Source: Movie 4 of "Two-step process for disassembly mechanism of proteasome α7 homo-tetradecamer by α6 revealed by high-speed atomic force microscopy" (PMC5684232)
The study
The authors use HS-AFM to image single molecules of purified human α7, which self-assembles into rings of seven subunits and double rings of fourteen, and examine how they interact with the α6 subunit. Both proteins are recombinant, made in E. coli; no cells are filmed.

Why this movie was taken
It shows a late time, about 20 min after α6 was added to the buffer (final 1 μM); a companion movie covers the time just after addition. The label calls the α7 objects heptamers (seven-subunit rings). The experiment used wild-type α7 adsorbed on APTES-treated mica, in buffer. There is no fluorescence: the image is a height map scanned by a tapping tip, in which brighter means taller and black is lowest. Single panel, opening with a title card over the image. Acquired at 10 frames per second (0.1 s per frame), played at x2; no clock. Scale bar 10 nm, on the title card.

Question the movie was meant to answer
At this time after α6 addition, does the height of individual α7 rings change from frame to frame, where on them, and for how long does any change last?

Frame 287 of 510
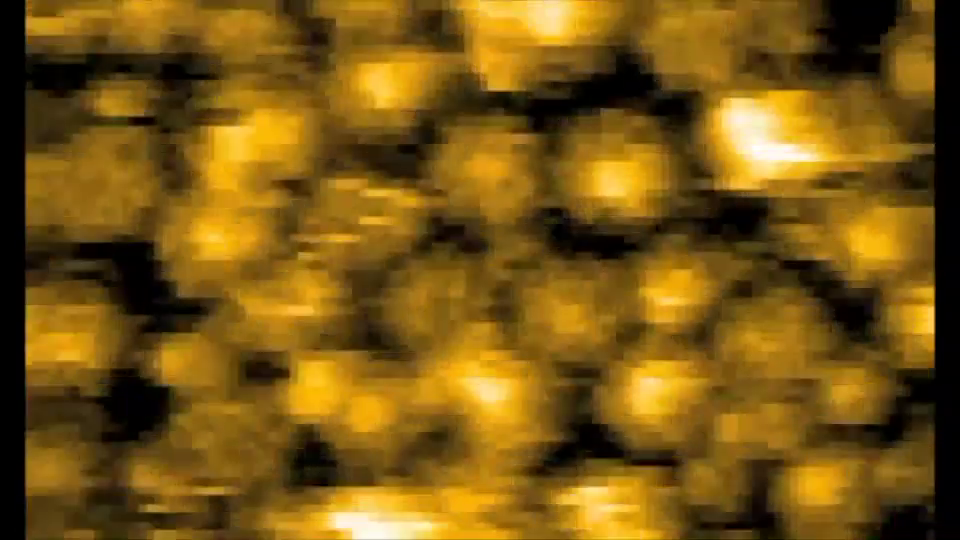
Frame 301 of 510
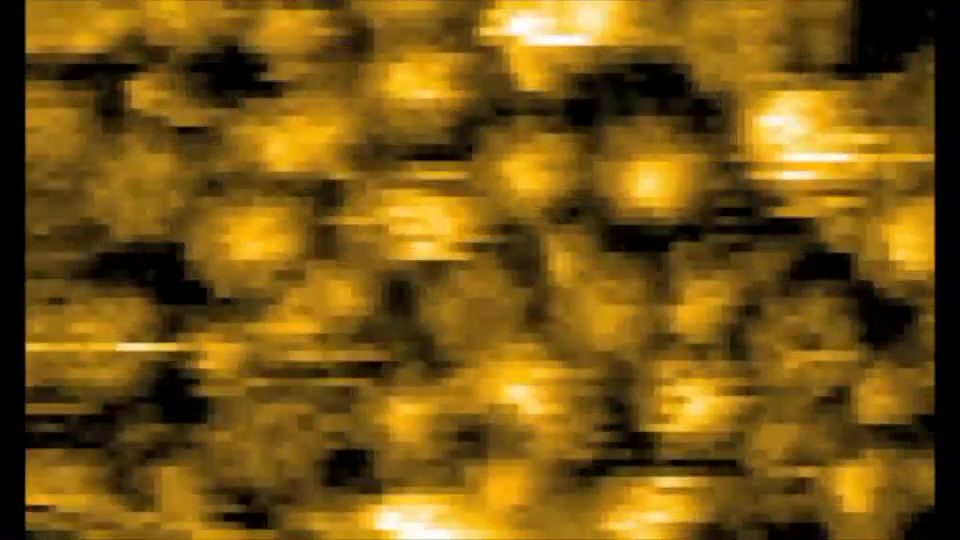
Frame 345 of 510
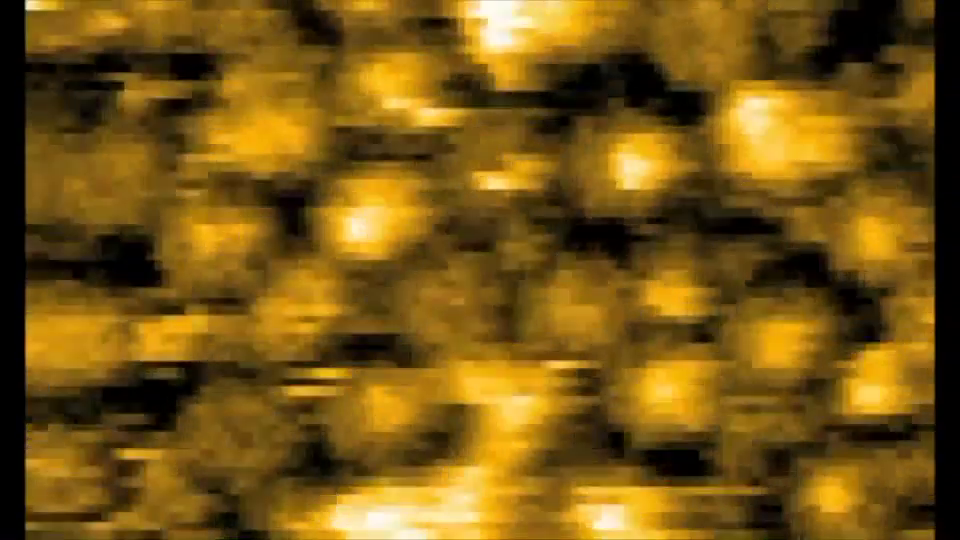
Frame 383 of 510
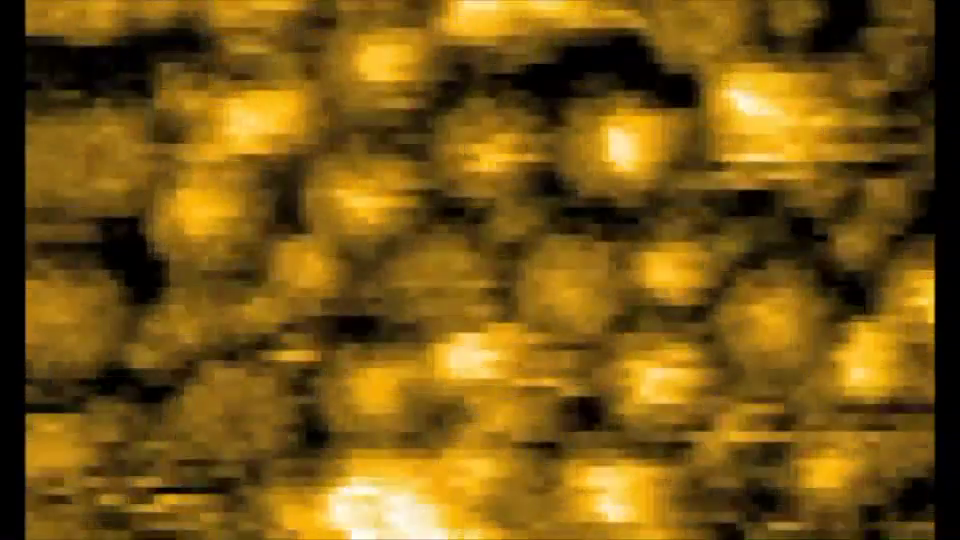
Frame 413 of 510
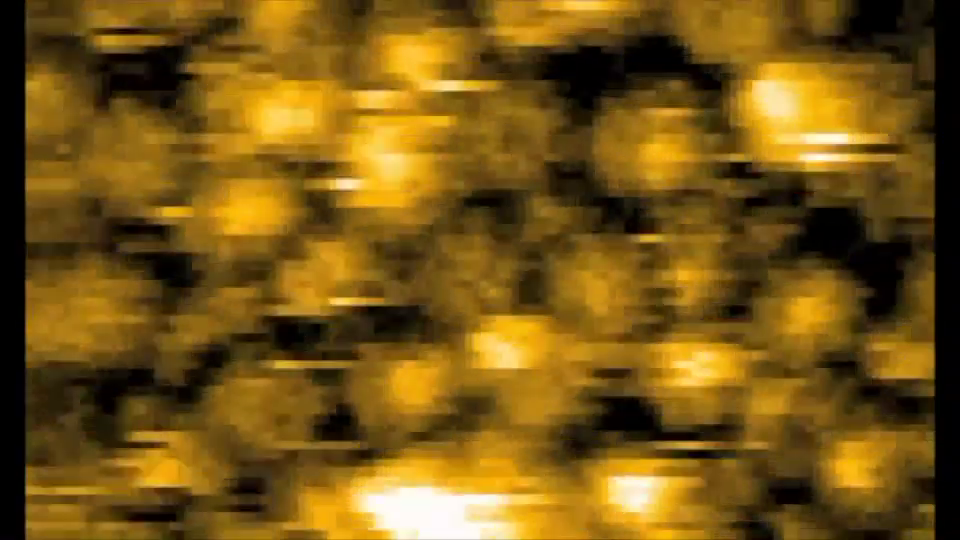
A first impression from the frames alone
A second, taller occupied level that steps up and falls back without opening the pore. The frames show the regained peak step to a taller one between two scans at about 308, hold for about 6 s, then fall at 402 to lower, off-centre patches. Nearby low rings do not brighten at the step up. The simple picture of one α6 per α7 ring predicts a single occupied height. Inference: a second α6 may stack on the first, or one α6 may switch orientation. Taller and lower levels also occur on the ring farther left at about 345-383.

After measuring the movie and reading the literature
Bound α6 shifts height on one α7 ring
On one of 11 occupied protein rings, the bound partner jumps between two scans to a slightly taller spot about 1 nm away, stays 6 seconds, then drops to a lower, looser state with no open pore seen up to the drop; the jump is too small for a second partner stacked on top, but its cause is untested.

Two tests could not be run: the movies opened hold no α6-free single rings at this scan rate, and this movie has no nm scale. The cause of what follows is therefore untested.

The change itself is real. The α7 ring in the central gap empties at about frame 162 and refills at about 235. Between scans 306 and 308 its peak steps up, holds for 63 scans (6.3 s) and at 402 falls to a lower, streaky state. The levels on either side of 308 do not overlap. None of 4 low rings brightens.

Its size argues against a second α6 stacked on the first. The step is 13-20% of the height gained on first binding, about 0.3-0.5 nm if that gain is the paper's 2.5 nm, and volume rises about 6%. The top moves sideways by 0.8-1.2 nm depending on the measure, 1-1.5 scan lines. Published mass spectrometry gives one α6 per α7 ring. One α6 in a new pose fits best.

Several results count against a broad claim. A strict test finds within-visit steps on 3 of 11 non-empty rings and none on 4 empty rings; 8 of 11 non-empty rings show none. Two of the other steps are larger, 35 and 56 units, and there an extra molecule arriving or leaving is not excluded. Volume on the central ring also differs between its two visits, 243 against about 308, so it is a rough measure. And the left ring, on the same scan lines, empties within a scan or two of the fall at 402. HS-AFM tips can dislodge even tightly bound protein, so a push by the tip is a serious rival.

Nor can a move in place be told from exchange of one α6 for another within 0.1 s. The pore is never seen open in scans 300-401, and this ring once stayed empty for about 5 s, but the left ring was empty for a single scan at 399.

In Movie 3, 28 binding events were nearly all too short for internal steps, though their heights vary.

The paper scores binding by eye as on or off. Its Fig. 2d plateaus differ and Fig. 2b shows different bound outlines, without comment; Figs 1, 3, 4 and S2 add nothing on bound heights. What is left as new is one well-measured switch between bound levels with a small lateral shift. It is a modest result, and calibrated heights at varied tapping force would decide it.

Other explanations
1. Tip-driven pose change or local scan effect: about 20%. For: HS-AFM tips disrupt even streptavidin-biotin under gentle scanning (PMC7496922); streaks follow 402; the left ring, sharing the same scan lines, empties within a scan or two of 402. Against: a general tip change would move stable rings, and they do not step. No movie varies force or scan rate, so this is untested.

2. Second α6 stacked on the first: about 6% for the 308 step. Against: predicts a step near 2.5 nm and a much larger volume; measured 0.3-0.5 nm and +6%; mass spectrometry gives 1:7 and 1:14, not 2:7, in passages read. For, elsewhere: a different ring drops by 56 units at 362, about half a first step, and the left ring gains 35 units with about 25% more volume. For those two rings an extra molecule is not excluded.

3. Change in the α7 ring under a fixed α6: about 8%. For: authors speculate α7 may change conformation. Against: rim level falls slightly, about 102 to 95.

4. Display rescaling or noise: about 3%. Against: other rings do not shift together; levels do not overlap.

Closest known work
PMC5684232 (source, opened) is nearest: same rings, on/off binding, 2.5 nm rise, uneven plateaus in Fig. 2d. Left as new: one measured switch between bound levels, with a lateral shift, with no open pore between them.

PMC4677347 (passages opened): α6-α7 complex is 1:7; α6 position uncertain; no dynamics.

PMC6539845 (passages opened): 1:7 and 1:14 complexes with α6 and α4; AFM of complexes, no bound sub-states in passages read.

PMC8123668 (passages opened): cryo-EM of flexible α7 double rings; no α6 complex.

PMC7496922 (passages opened): tip-induced loss of bound streptavidin; supports the tip rival; concerns release, not steps between bound heights.

PMC9833559 and PMC6255864 (abstracts only): methods for orientations and height dynamics in HS-AFM.

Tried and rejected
Noise-threshold segmentation over-split every ring including empty ones; its level counts are not used. Ranking the 308 step against all window steps on its own ring gave only 0.73, because binding and unbinding steps on that ring are larger; a test restricted to occupied scans was used. My first draft implied sub-levels on most rings; the strict test gave 3 of 11 and the claim was narrowed. Ring B's dip and recovery does not pass that test. Synchrony with ring B rejected by timing. My first shift estimate of 1.3 nm was lowered to 0.8-1.2 nm. First drift script failed and was rewritten. Two further searches found no direct match.

